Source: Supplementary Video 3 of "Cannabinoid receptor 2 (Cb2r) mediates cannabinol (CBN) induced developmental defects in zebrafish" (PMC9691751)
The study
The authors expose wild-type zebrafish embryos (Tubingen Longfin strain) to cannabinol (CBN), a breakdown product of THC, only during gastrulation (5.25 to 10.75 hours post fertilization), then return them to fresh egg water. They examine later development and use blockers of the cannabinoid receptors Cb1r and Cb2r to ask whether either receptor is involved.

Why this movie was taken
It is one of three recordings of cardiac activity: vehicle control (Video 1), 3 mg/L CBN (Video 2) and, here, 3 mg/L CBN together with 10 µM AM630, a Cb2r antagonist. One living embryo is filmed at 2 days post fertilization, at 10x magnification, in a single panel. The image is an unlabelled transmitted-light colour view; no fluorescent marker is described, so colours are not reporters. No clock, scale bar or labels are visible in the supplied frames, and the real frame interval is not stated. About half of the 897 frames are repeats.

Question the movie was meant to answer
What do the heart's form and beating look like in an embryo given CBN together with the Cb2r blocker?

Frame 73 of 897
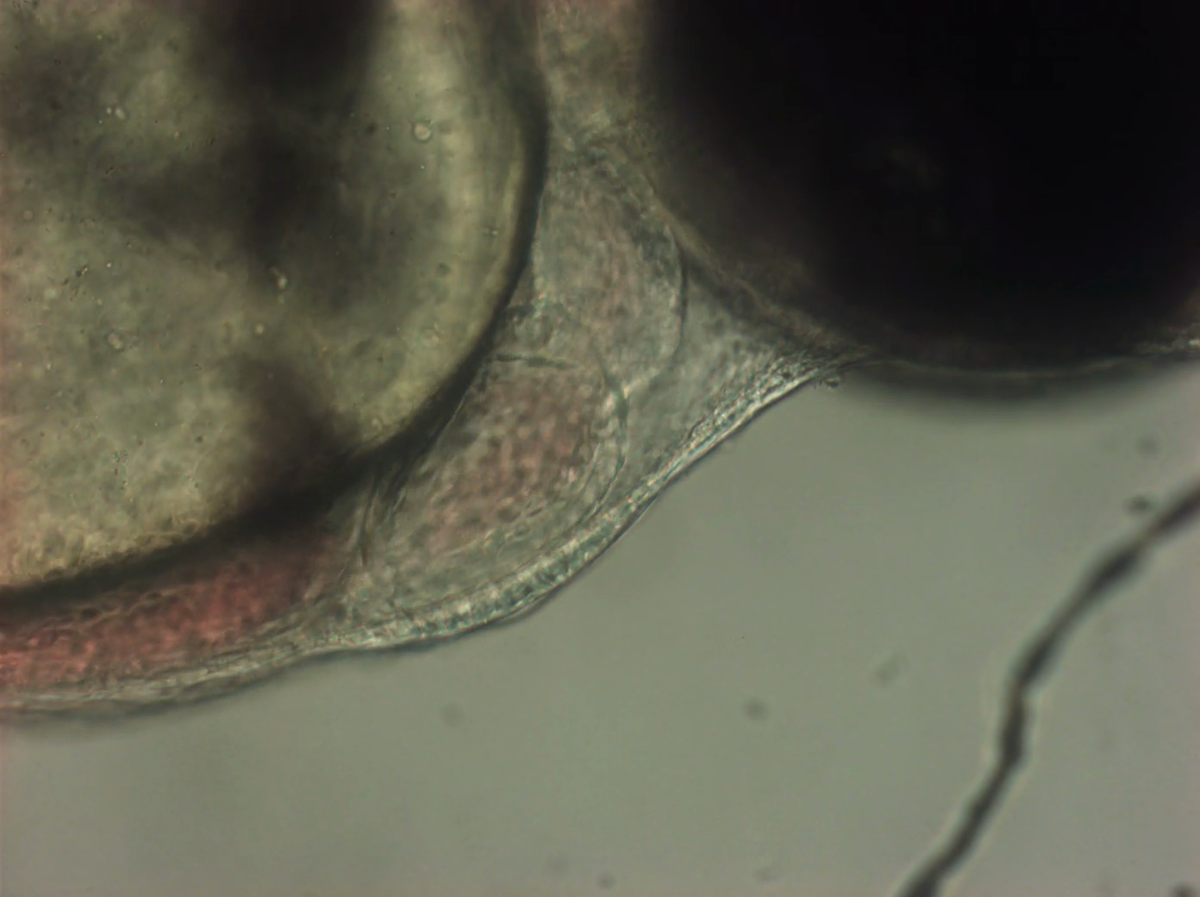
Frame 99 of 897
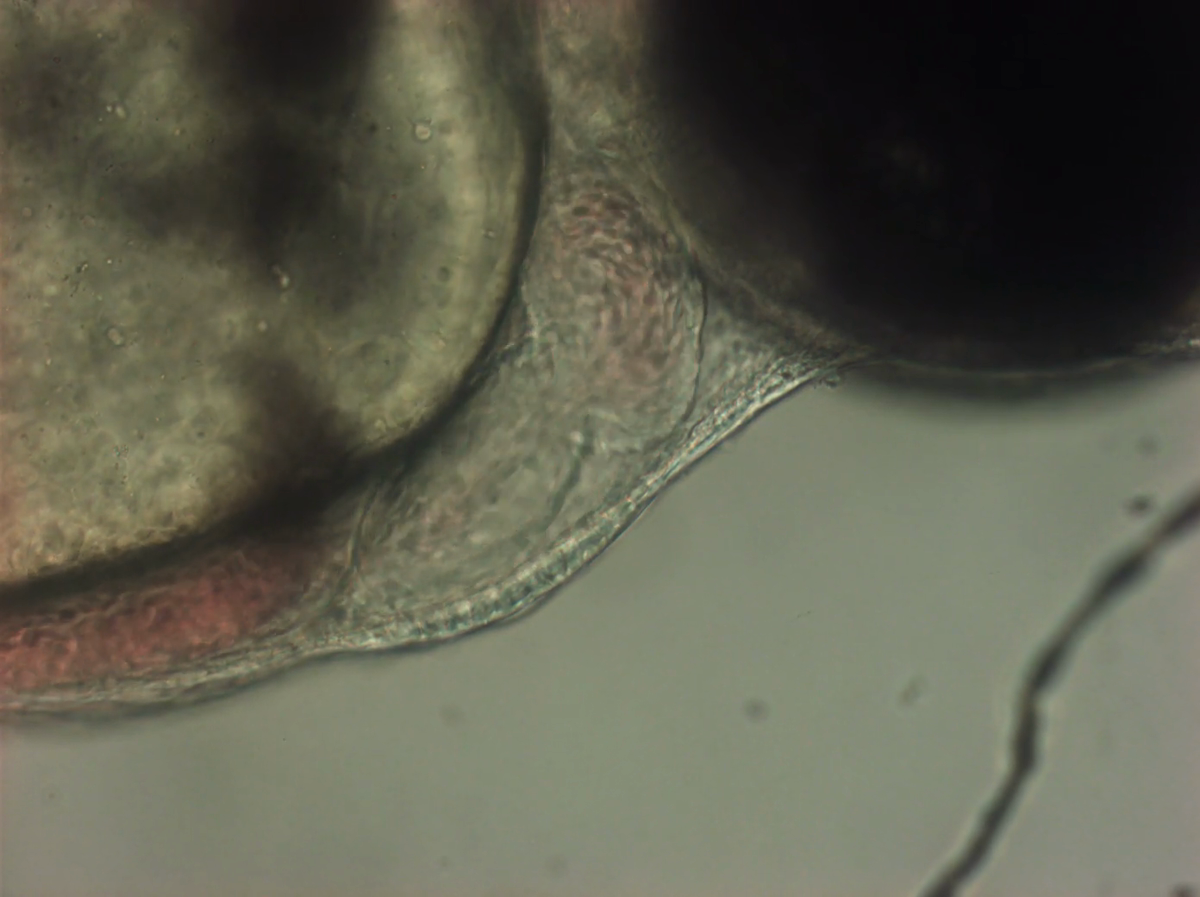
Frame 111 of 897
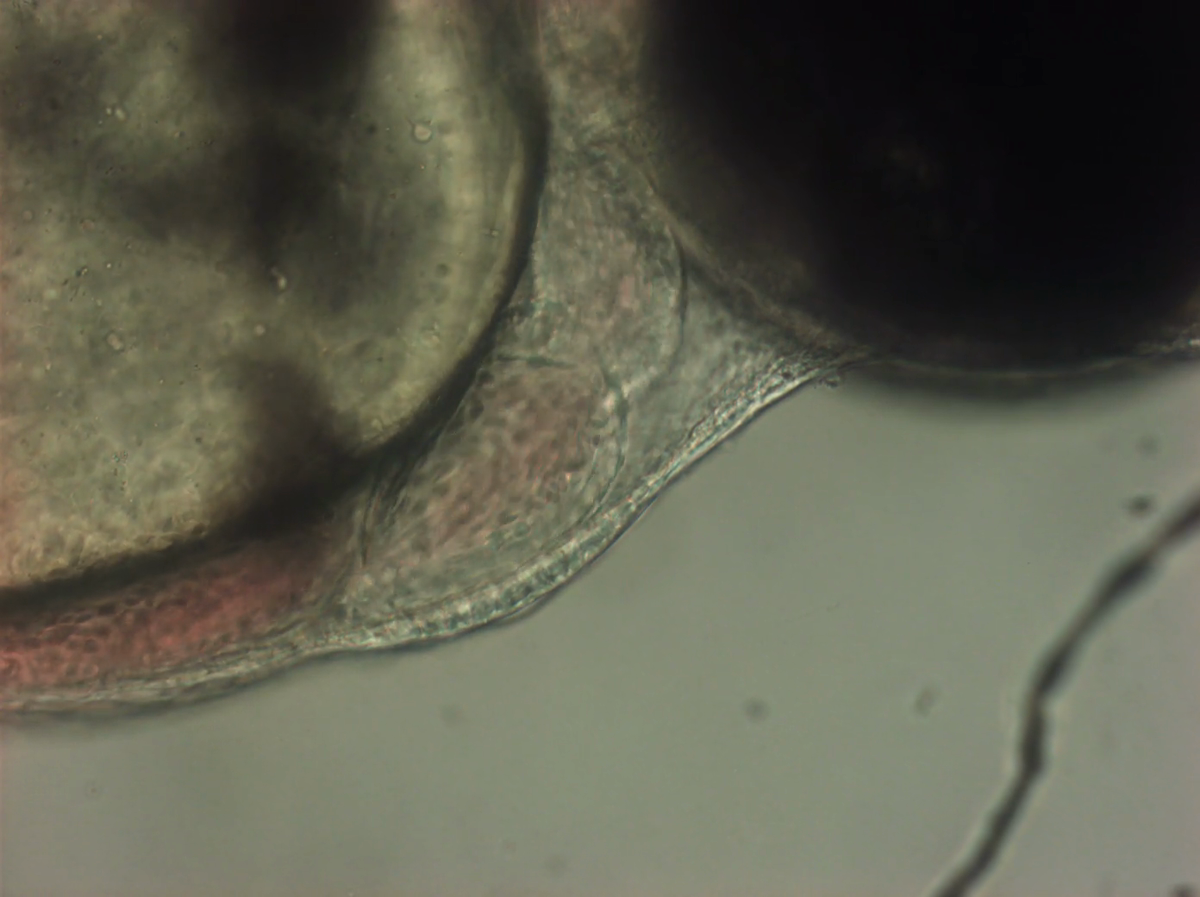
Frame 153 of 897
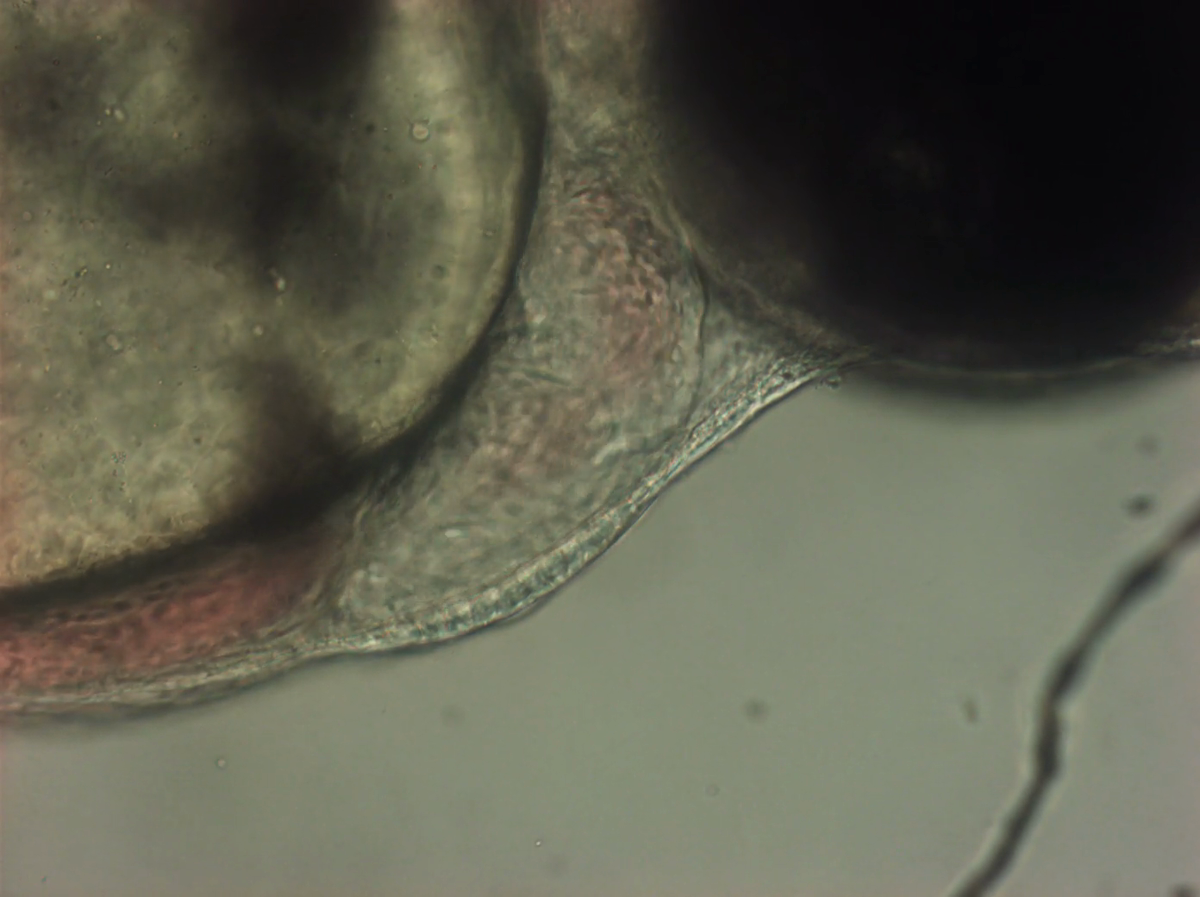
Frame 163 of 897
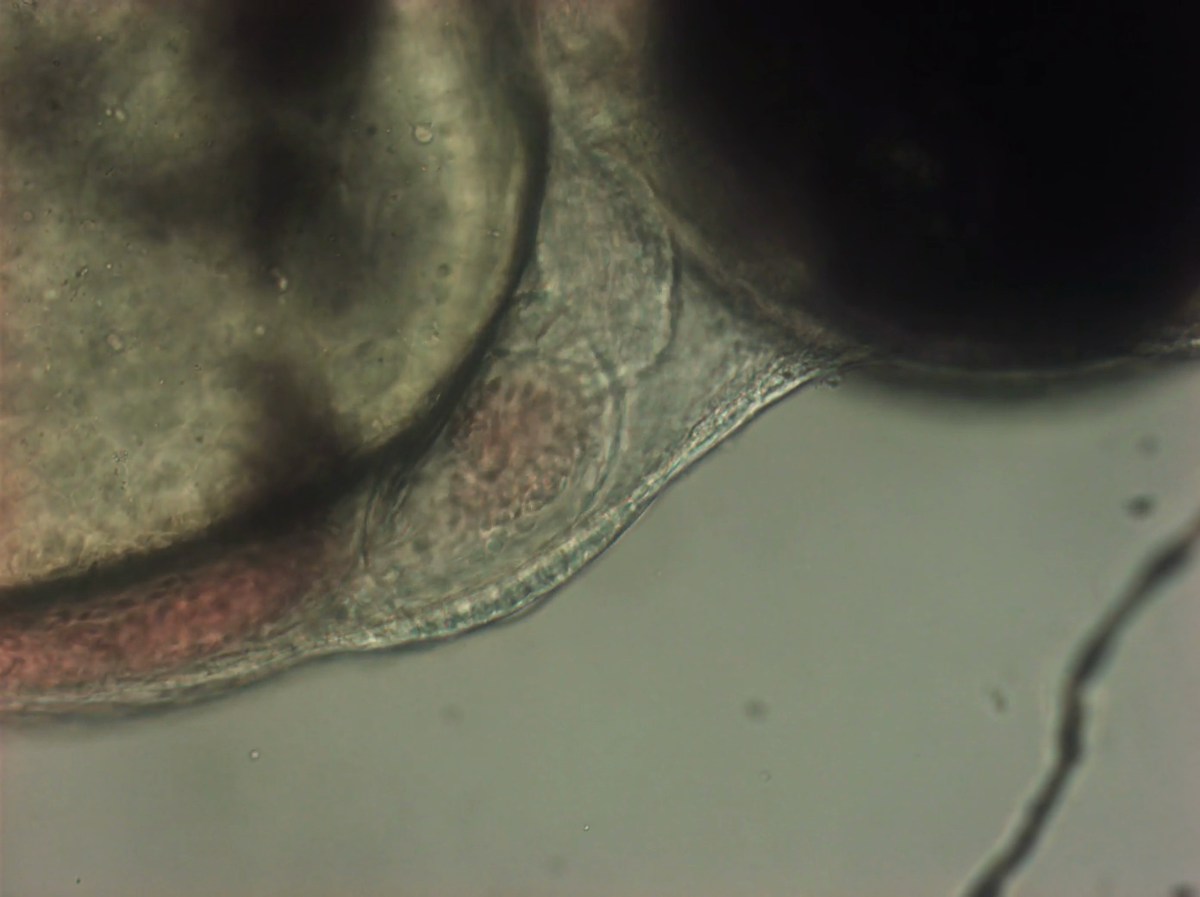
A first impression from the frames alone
The ventricle regains red cells before the atrium visibly empties. Seen: at frames 73, 111, 261, 677, 769 and 897 the small ventricle holds red cells while the atrium is still full behind a sharp canal boundary. At 153, 641 and 789 that boundary is gone and blood spans the canal. Filling therefore has two steps. Known: outflow valves are immature at this age, and embryonic ventricular filling is usually credited mainly to atrial contraction. Inference: the first step is either blood falling back from the outflow tract or suction through a partly open canal. These would mean opposite things for how well this treated heart pumps.

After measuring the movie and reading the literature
Ventricle half-fills before the atrium squeezes
In one treated two-day-old zebrafish embryo, the relaxing ventricle regains about half of its red-cell signal before the atrium visibly contracts, most likely by the early filling from the atrium already described in zebrafish embryos.

What could not be tested comes first: no red cell was followed through the canal, no pressure was measured, and there is one embryo per treatment. The timing is seen; the route is inferred; suction and any effect of treatment are untested.

The timing is solid. This embryo's heart beats 49 times, very regularly, so I sorted all frames by position in the beat. The ventricle is emptiest at phase 13 of 24. By phase 17-19 it has regained about half of its red signal while the atrium remains at 97%: 41 of 42 frames meet both criteria. The atrium starts to lose red signal only at 19.5-19.75, with the ventricle at 57-65%. Walls agree at the sites that could be tracked: the ventricle has made about half of its outward movement while the atrium has not moved in, and motion at the atrial inflow end surges only at 19.5. Of the reader's frames, five of six early ones hold; 769 is already in the squeeze, and 153, 641 and 789 are the squeeze itself.

Where does the early blood come from? The evidence favours the atrium, at about 75%. The tip of the ventricle reddens last, the canal side leads in 33 of 34 early frames, and atrial blood shifts towards the canal before the atrium contracts. Two measurements are awkward. The red front is not a clean wave: pixels just past the canal are late and much of the ventricle reddens together. And texture near the canal drifts towards the atrium in early relaxation, as backflow would. I read that drift as the wall descending, but wall and cells were not separated. Some backflow from the partly hidden outflow therefore remains possible.

The vehicle embryo shows little ventricular red before its atrium empties (0-27%, depending on site and marker). It is a different view with fewer visible red cells, and clear plasma could fill it unseen, so this is a lead only. CBN alone shows no readable blood in the heart.

The source paper reports heart rate and a largely normal form, nothing on filling, in the text passages, Figures 1 and 3, and supplement text that I read. Two-step filling is already known: PMC2773122 names early filling by ventricular suction and later filling by atrial contraction in zebrafish embryos. What is left is a number for one embryo. A useful repeat would compare several embryos per group in matched views with a plasma tracer.

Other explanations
1. Blood falling back from the outflow tract, about 12%. For: texture in the canal and proximal ventricle moves downward at phase 13-17. Against: the top end reddens last, distal texture is static or slightly upward (-1,-1) to (-1,-4), and proximal leads in 33 of 34 frames. The outflow is partly hidden.
2. Atrial contraction already begun out of view pushes the early blood, about 10%. For: atrial inflow red dips at phase 15 and recovers only to 0.9; mid-atrial motion rises briefly at 14.5 (4.1). Against: ventricular motion rises at the same moment (4.0), and inflow-end motion surges only at 19.5.
3. Overlap in depth or cells that never left, about 3%. Against: the ventricle clears to the same minimum at phase 13 (spread 0.002 of a 0.12 range), and single cells are visible inside it (frame 37).
Separate question, cause: whether treatment changes early filling is untested, 1 embryo per group. The vehicle ventricle might fill early with red-cell-free plasma that colour cannot show; its wall kymographs were too ambiguous to score.

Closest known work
PMC2773122 (opened): zebrafish embryos at 36-58 hpf, red-cell imaging; names an E wave, 'early diastolic filling due to ventricular suction', and an A wave from atrial contraction, and says lidocaine slowing lengthens the gap between them. Same: species, age, two-step filling, AV canal. Left as new: only the number for this one CBN+AM630 embryo (about half of ventricular red signal before the squeeze).
PMC5679653 (opened, passages): light-sheet ventricular simulations; no early/atrial split in those passages.
PMC6831700 (opened, passages): retrograde AV flow after valve ablation; no early-filling result there.
PMC10177468 (not opened; search listing): ethanol but not cannabinoid exposure affects zebrafish cardiac development.

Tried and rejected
Blood velocity by ensemble correlation, in brightness and in colour residual with shuffled-beat controls: in the ventricle mostly wall motion or near the shuffled level, so it does not settle flow direction; the results that point the other way are reported above. Automatic wall tracks at ventricular row y=95 and atrial (132,152) jumped edges. Absolute timing: frame interval unknown, so only cycle fractions are used. Vehicle wall motion: ambiguous. Literature: seven filling, flow or valve searches and one cannabinoid search gave nothing closer than PMC2773122 (34).

